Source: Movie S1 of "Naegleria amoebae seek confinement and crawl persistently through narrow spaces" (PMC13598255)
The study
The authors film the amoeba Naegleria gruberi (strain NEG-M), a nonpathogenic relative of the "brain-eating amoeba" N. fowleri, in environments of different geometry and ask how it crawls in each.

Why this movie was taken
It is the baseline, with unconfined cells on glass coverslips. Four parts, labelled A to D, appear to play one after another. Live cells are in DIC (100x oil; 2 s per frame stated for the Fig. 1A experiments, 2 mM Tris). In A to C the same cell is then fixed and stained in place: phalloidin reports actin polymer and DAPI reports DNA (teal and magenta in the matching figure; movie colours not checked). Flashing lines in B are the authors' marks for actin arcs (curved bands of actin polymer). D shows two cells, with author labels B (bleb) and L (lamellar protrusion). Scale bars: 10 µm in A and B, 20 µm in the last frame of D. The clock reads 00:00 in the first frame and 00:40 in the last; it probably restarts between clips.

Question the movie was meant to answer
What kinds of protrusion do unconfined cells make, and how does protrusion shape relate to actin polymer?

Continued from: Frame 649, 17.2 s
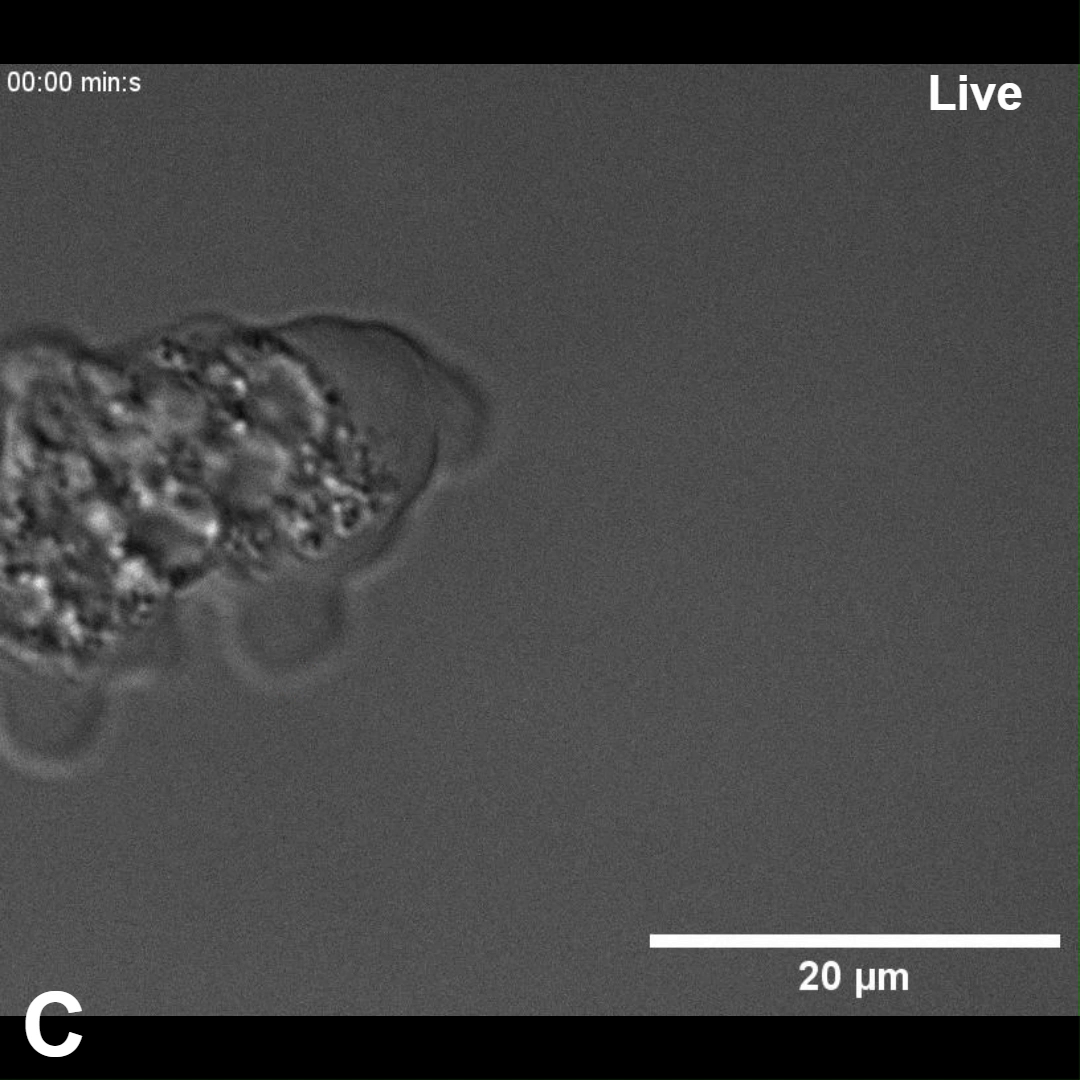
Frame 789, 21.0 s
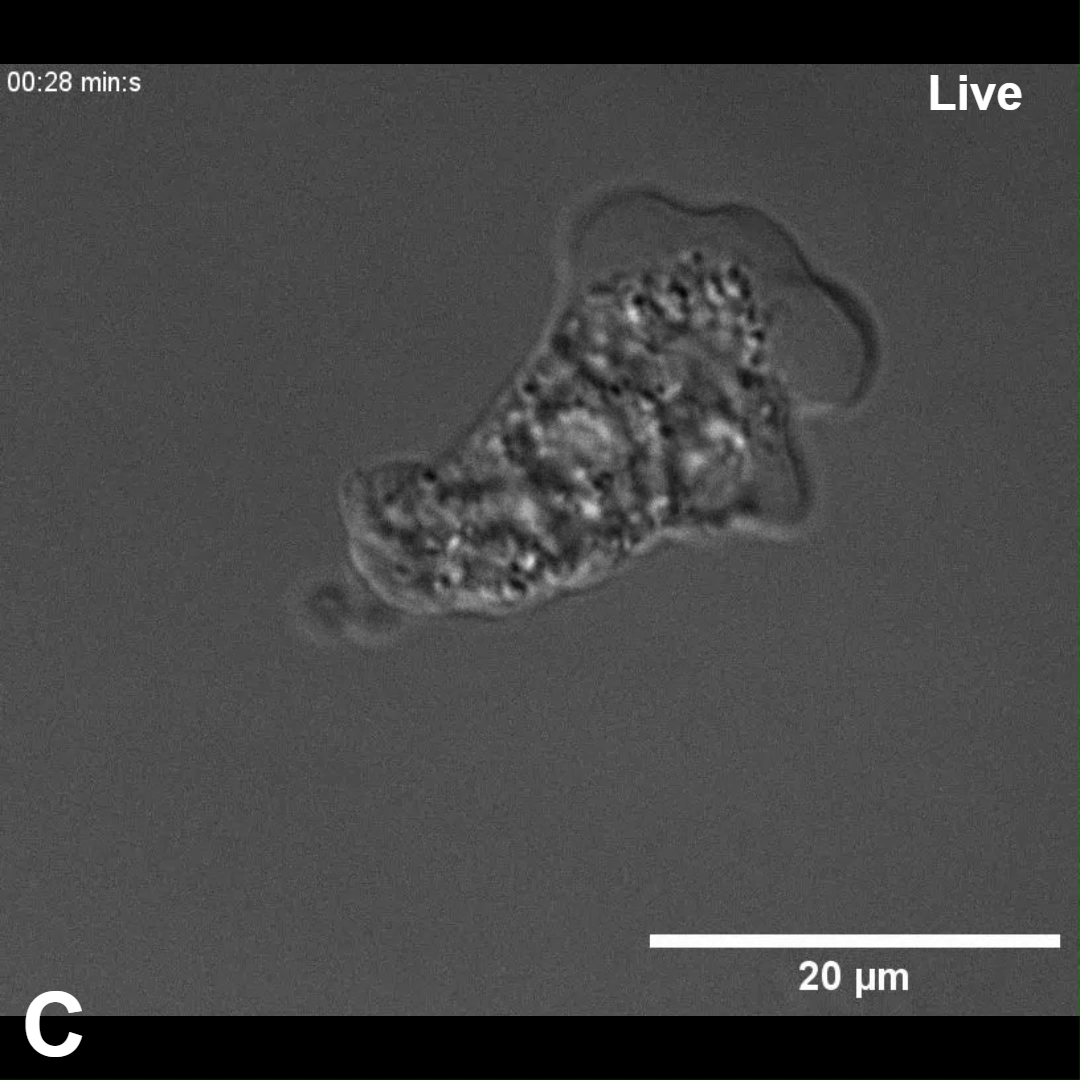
The amoeba crawls quickly by expanding clear lobes and letting cytoplasm flow into them, then almost stops. Its leading side advances about 19 µm in the first 22 s (0.9 µm/s), confirming the cap as the front. Granules and vacuoles repeatedly catch up: the clear dome at 8 s is partly filled by 10 s, and at 12 s its curved edge is still visible as a thin line inside a newly advanced edge, then gone by 14 s. That nested line is what a bleb leaving its old cortex behind would show, though an overlapping sheet could look similar. Another lobe bulges out by about 4 µm between 14 and 16 s, and fresh clear lobes lie beyond the granules at 18 and 20 s. Such bursts fit blebbing, but DIC leaves actin-driven lobes possible.

One flank dome takes in granules by 4 s yet keeps a clear rim until at least 8 s before joining the body; the other becomes a granular arm, so my suggestion that such domes do little was premature. That arm then becomes the tail, loses most of its granules by 14 s and collapses by 18 s into small knobs, probably through myosin contraction.

From 22 to 28 s the rear creeps in by less than 1 µm while the scalloped front barely moves and its lobes stay clear. This may be a natural pause or early fixation, despite the "Live" label.

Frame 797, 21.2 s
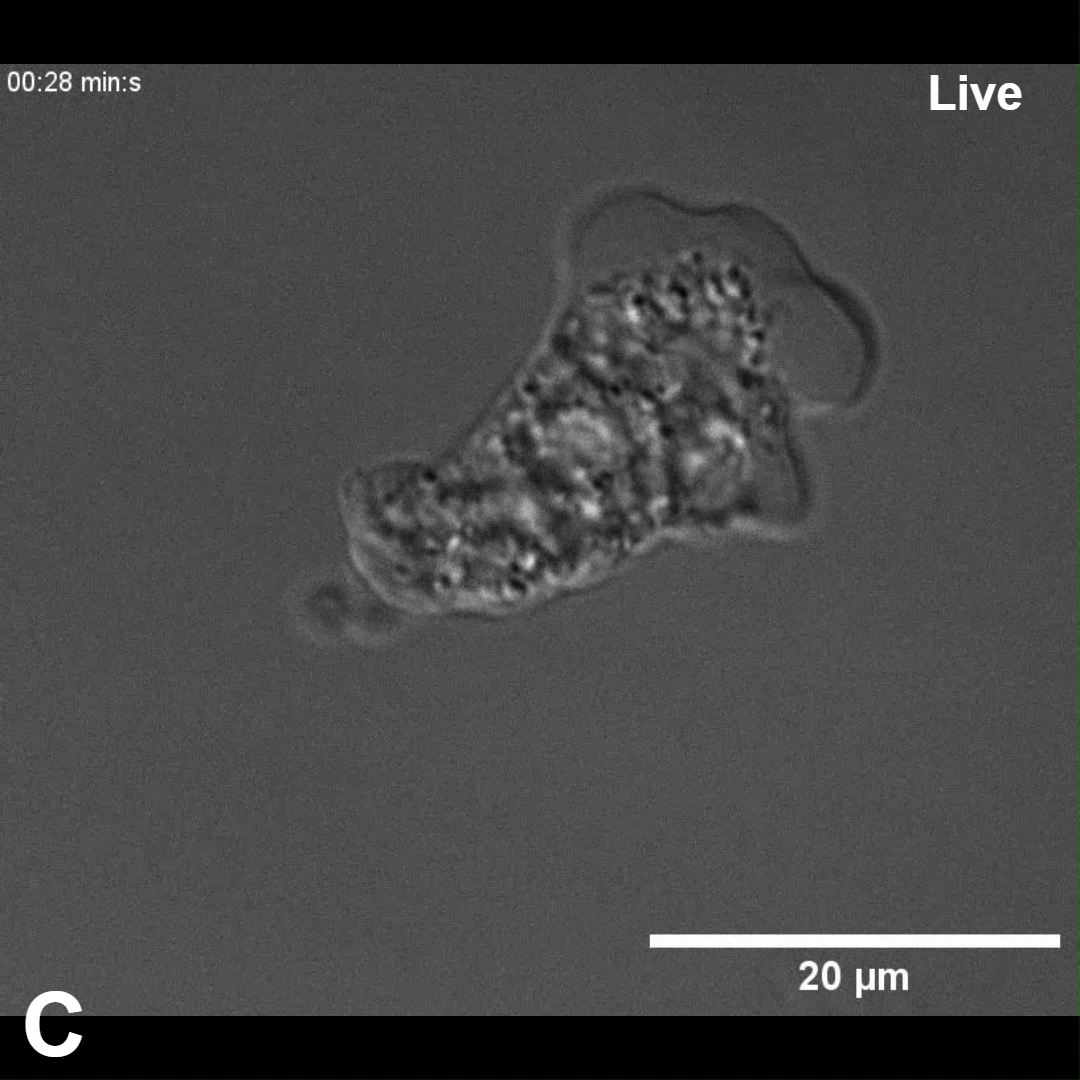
The amoeba shows no new behaviour here. The clock still reads 00:28 and even its granules, which jiggle in living cytoplasm, hold the same positions, so this is probably the same instant held on screen. It therefore cannot help decide whether the slowdown after 22 s was a natural pause or early fixation.

The held moment does give a baseline for the stain to come. The front carries a broad, scalloped clear margin and a smaller clear corner on its flank, with granules stopping at their bases, while blurred knobs remain at the rear. If the front lobes are recent blebs, phalloidin should show an arc near the granule boundary; if they are actin-driven sheets, polymer should fill them and be strong toward the leading edge. Intermediate patterns are possible, because a bleb can rebuild its cortex and fill with actin within seconds in other cells.

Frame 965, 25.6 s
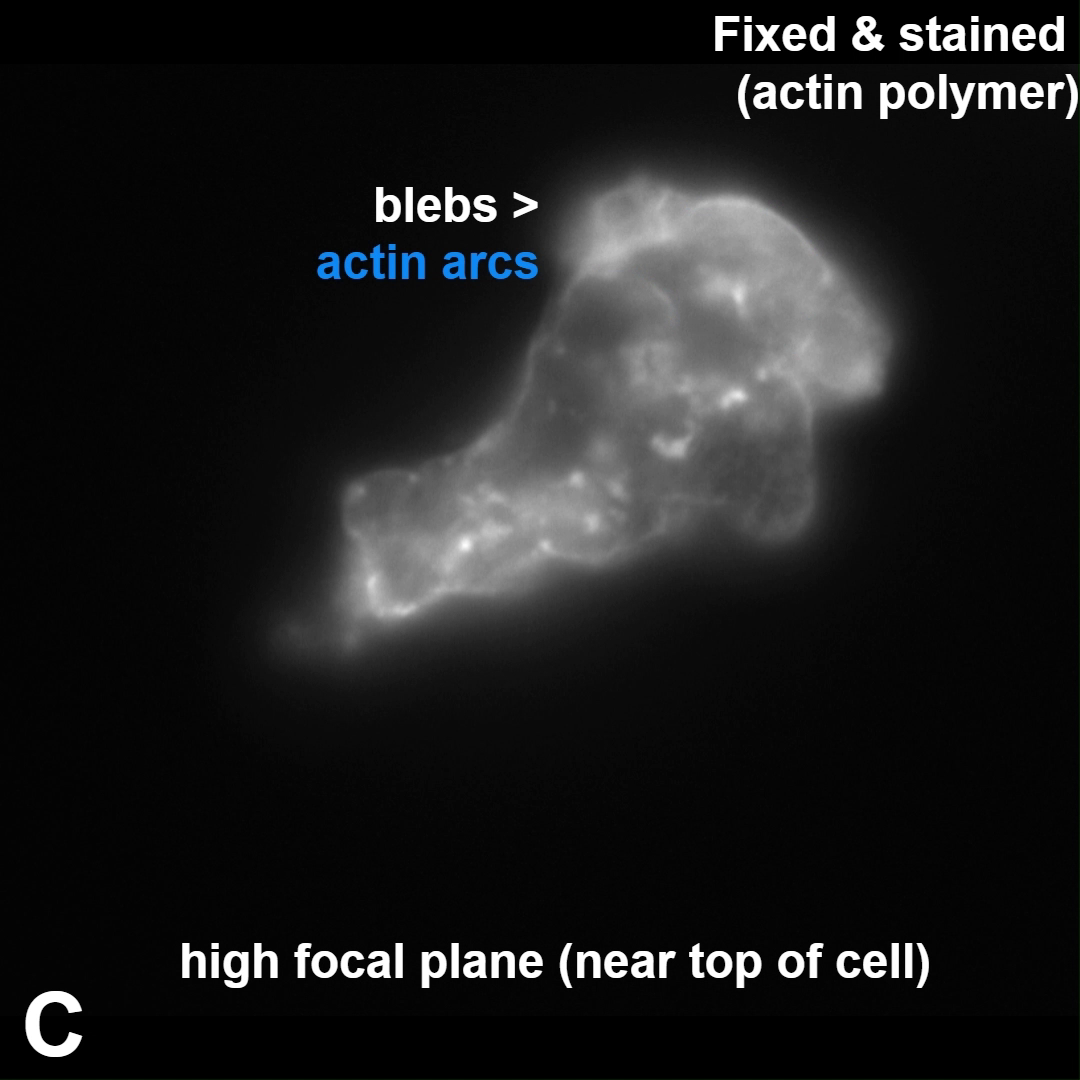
The amoeba turns out to combine both protrusion types at different heights, so my earlier bleb-or-sheet test of its front was too simple. With focus near the glass, phalloidin fills the front with bright, uneven polymer, as expected of an actin-driven lamella, and the authors call it a lamellar protrusion. Near the top, smooth curved lines outline rounded lobes: a broad one across the front and a smaller arc, about 5 µm wide, behind it. The authors label these blebs with actin arcs. Such arcs could be abandoned cortex or the rebuilt edges of overlapping blebs.

Pressure probably lifts membrane most easily where it is free of the glass, while the sheet below gains traction. The flank corner is now a rounded lobe with a thin polymer rim and dim interior, more bleb-like than lamellar.

Near the glass, the tail carries puncta, possibly adhesions, and a 3 µm actin ring may coat an endocytic vesicle. The cell is fixed; the change between these views is focal height, not movement.

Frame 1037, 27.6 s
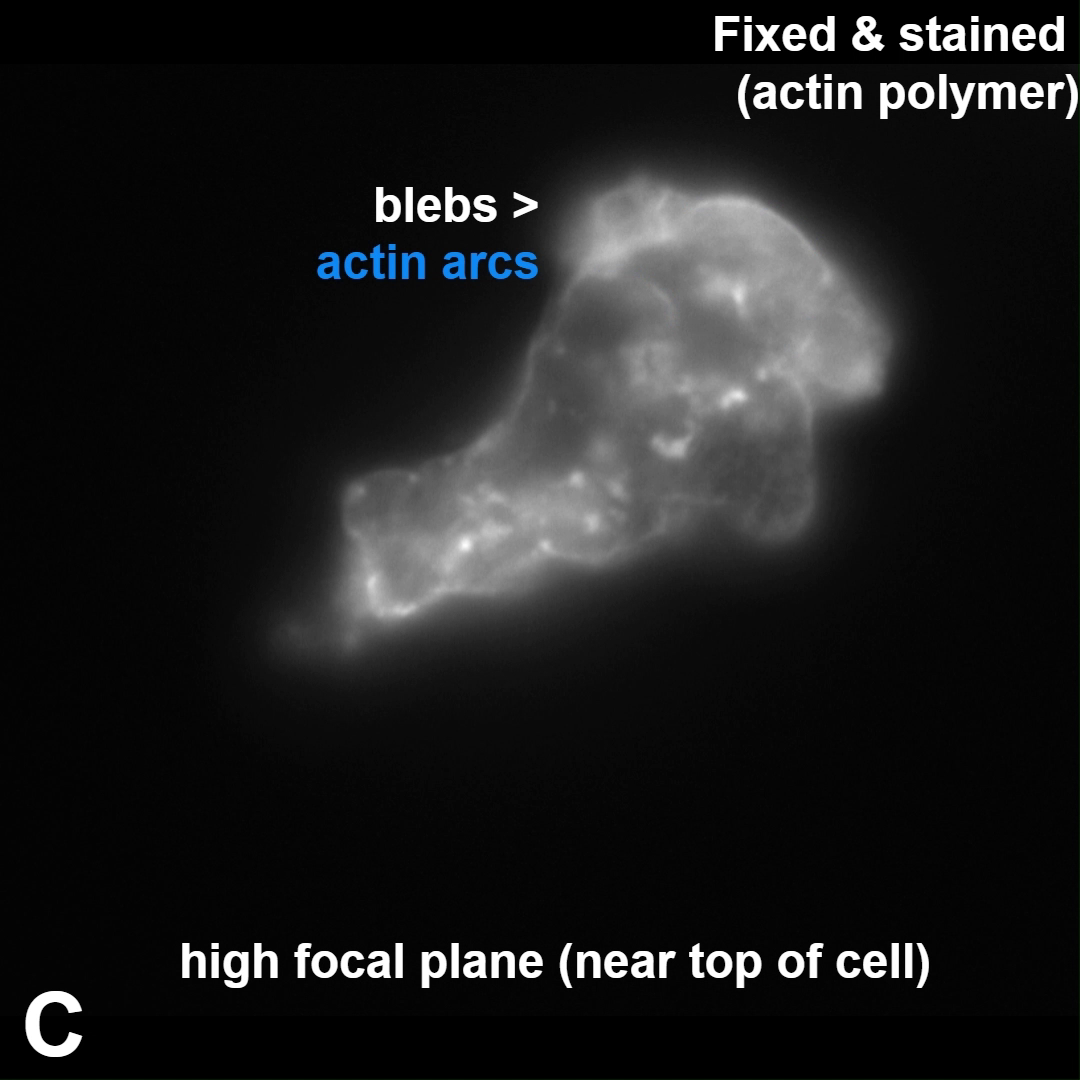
The fixed amoeba stays unchanged, but the authors' flashing marks now show which actin lines near its top they read as arcs: the two I had picked out, plus a short segment that continues the broad arc after a gap. Both arcs bow toward the front and are nested, the smaller lying several micrometres behind the larger.

Their positions in the live cell suggest that they are not equivalent. The smaller arc lies within about 0.5 µm of where the cell's leading edge stood at 14–16 s, before a clear lobe moved beyond it by 18–20 s. It is therefore probably cortex left behind by that lobe. The broad arc follows the upper front margin that the lobe reached at 20 s and held to 28 s, so much of it is probably the working cortex of that bleb. This comparison assumes the cell did not shift during staining; its outline agrees with the last live frame to roughly 0.5 µm. In Dictyostelium old cortex disappears within seconds (PMC6375592), so survival from 16 to 28 s would be long unless fixation had already begun when the cell stalled at 22 s.

The short segment runs inside the outline, with blurred polymer beyond that may be the lamella below. The gap could mean local cortex breakdown or simply actin leaving focus. The flank lobe's rim is unmarked, so calling it bleb-like remains my inference.

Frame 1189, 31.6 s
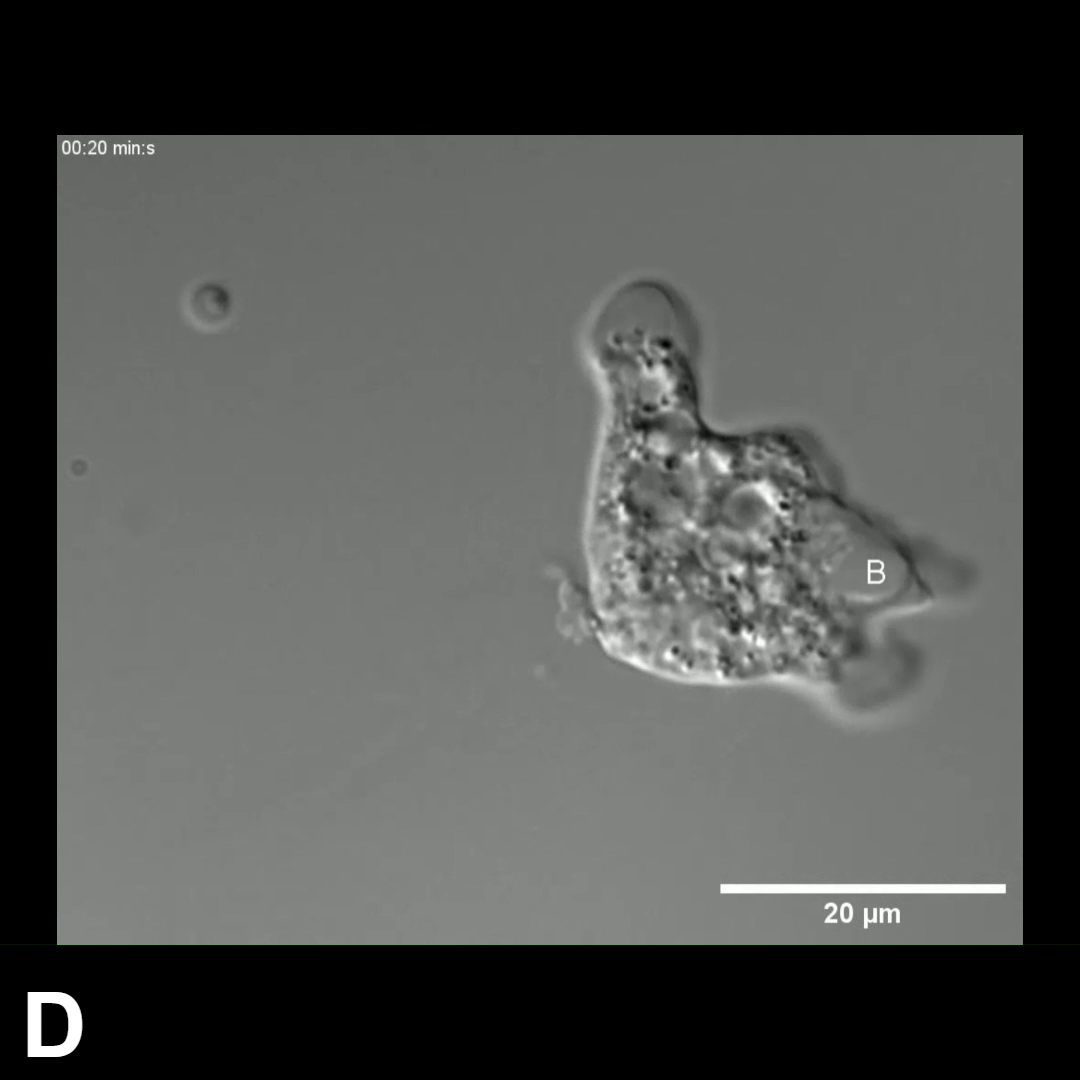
This new live amoeba advances with lamellar sheets and blebs at once, in different rhythms. The side the authors mark L spreads fairly steadily, about 13 µm in 18 s, as a ragged sheet whose folds change between 6 and 12 s. That suits continuous actin assembly. The adjoining end moves in steps: a smooth clear dome, marked B, swells by 6 s, granules fill it by 10 s as its edge nearly stalls, then a new dome pushes on about 9 µm by 20 s, with granules following into its neck. That suits pressure-driven blebbing, though D offers no stain to show cortex.

Granules withdraw from the end of the tail first, leaving it clear by 2–4 s. Between 2 and 6 s the tail draws in by about 13 µm, then crumples into knobs and loses its trailing fibre by 20 s. Myosin contraction there probably squeezes the contents forward and supplies pressure for the blebs.

Blebs also appear on the lamellar side at 16 and 20 s, the latter overlapping the sheet. Lamellae and blebs therefore coexist in one live cell, strengthening the reading from the fixed cell in C.

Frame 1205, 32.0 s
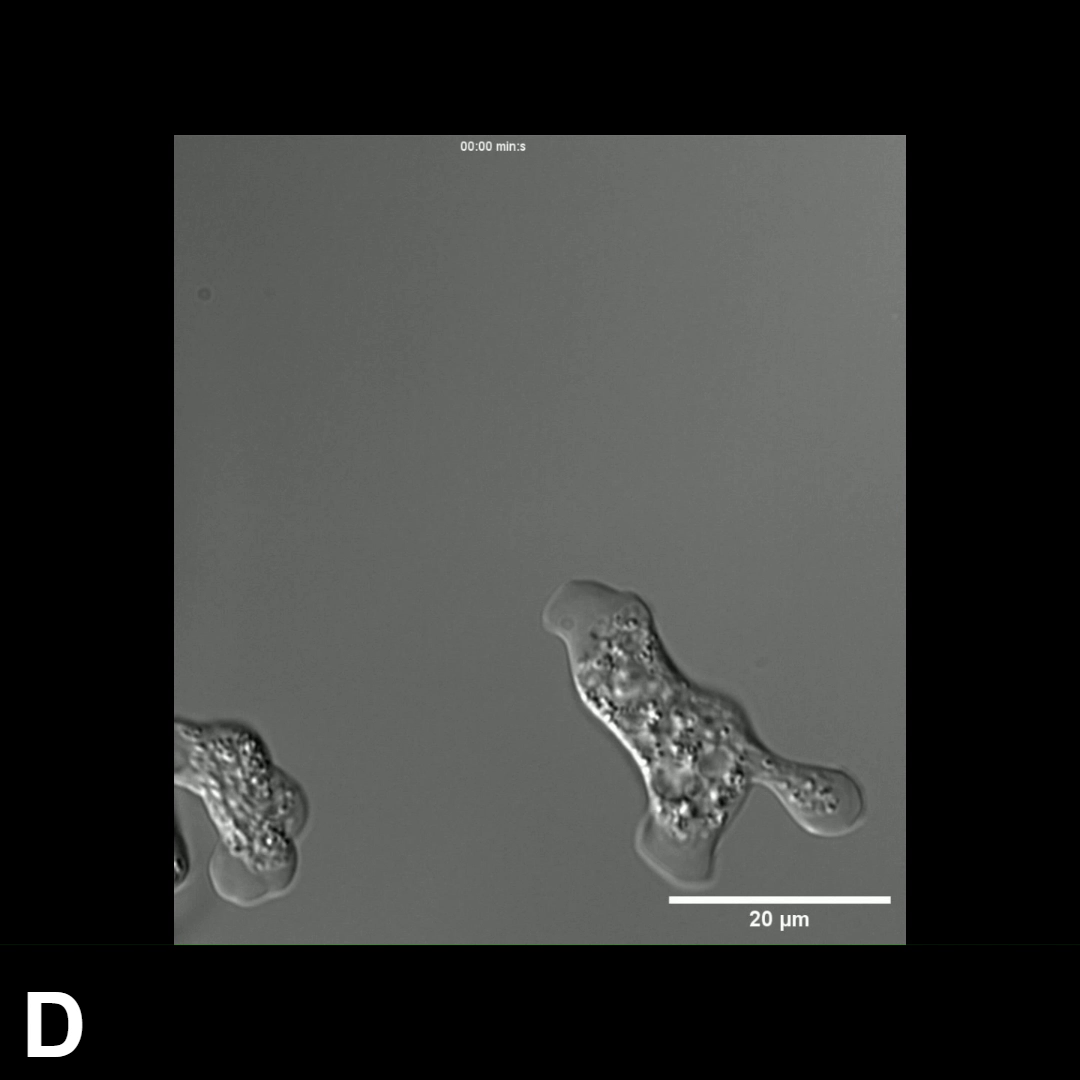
This is the second of D's two featured amoebae, alive and about 29 µm long, and it has three protrusions open at once. One end carries a gently lobed clear cap about 10 µm wide, and the other a narrower, more angular clear lobe. Granules stop at the bases of both. The cap's rounded outline leans toward a bleb and the angular lobe toward an actin-driven sheet, but growth rhythm, which separated the two in the previous cell, cannot be read from one frame.

The third protrusion, a side arm about 10 µm long, joins the body through a slender neck and already holds granules behind a clear rim. It could be an older lobe that cytoplasm has entered, or a tail being emptied, as the granular arm became in C.

A neighbour, partly in view, also bears clear, rounded lobes, one crossed by a thin curved line that could be an overlap or an earlier edge. Direction of travel is still unknown.

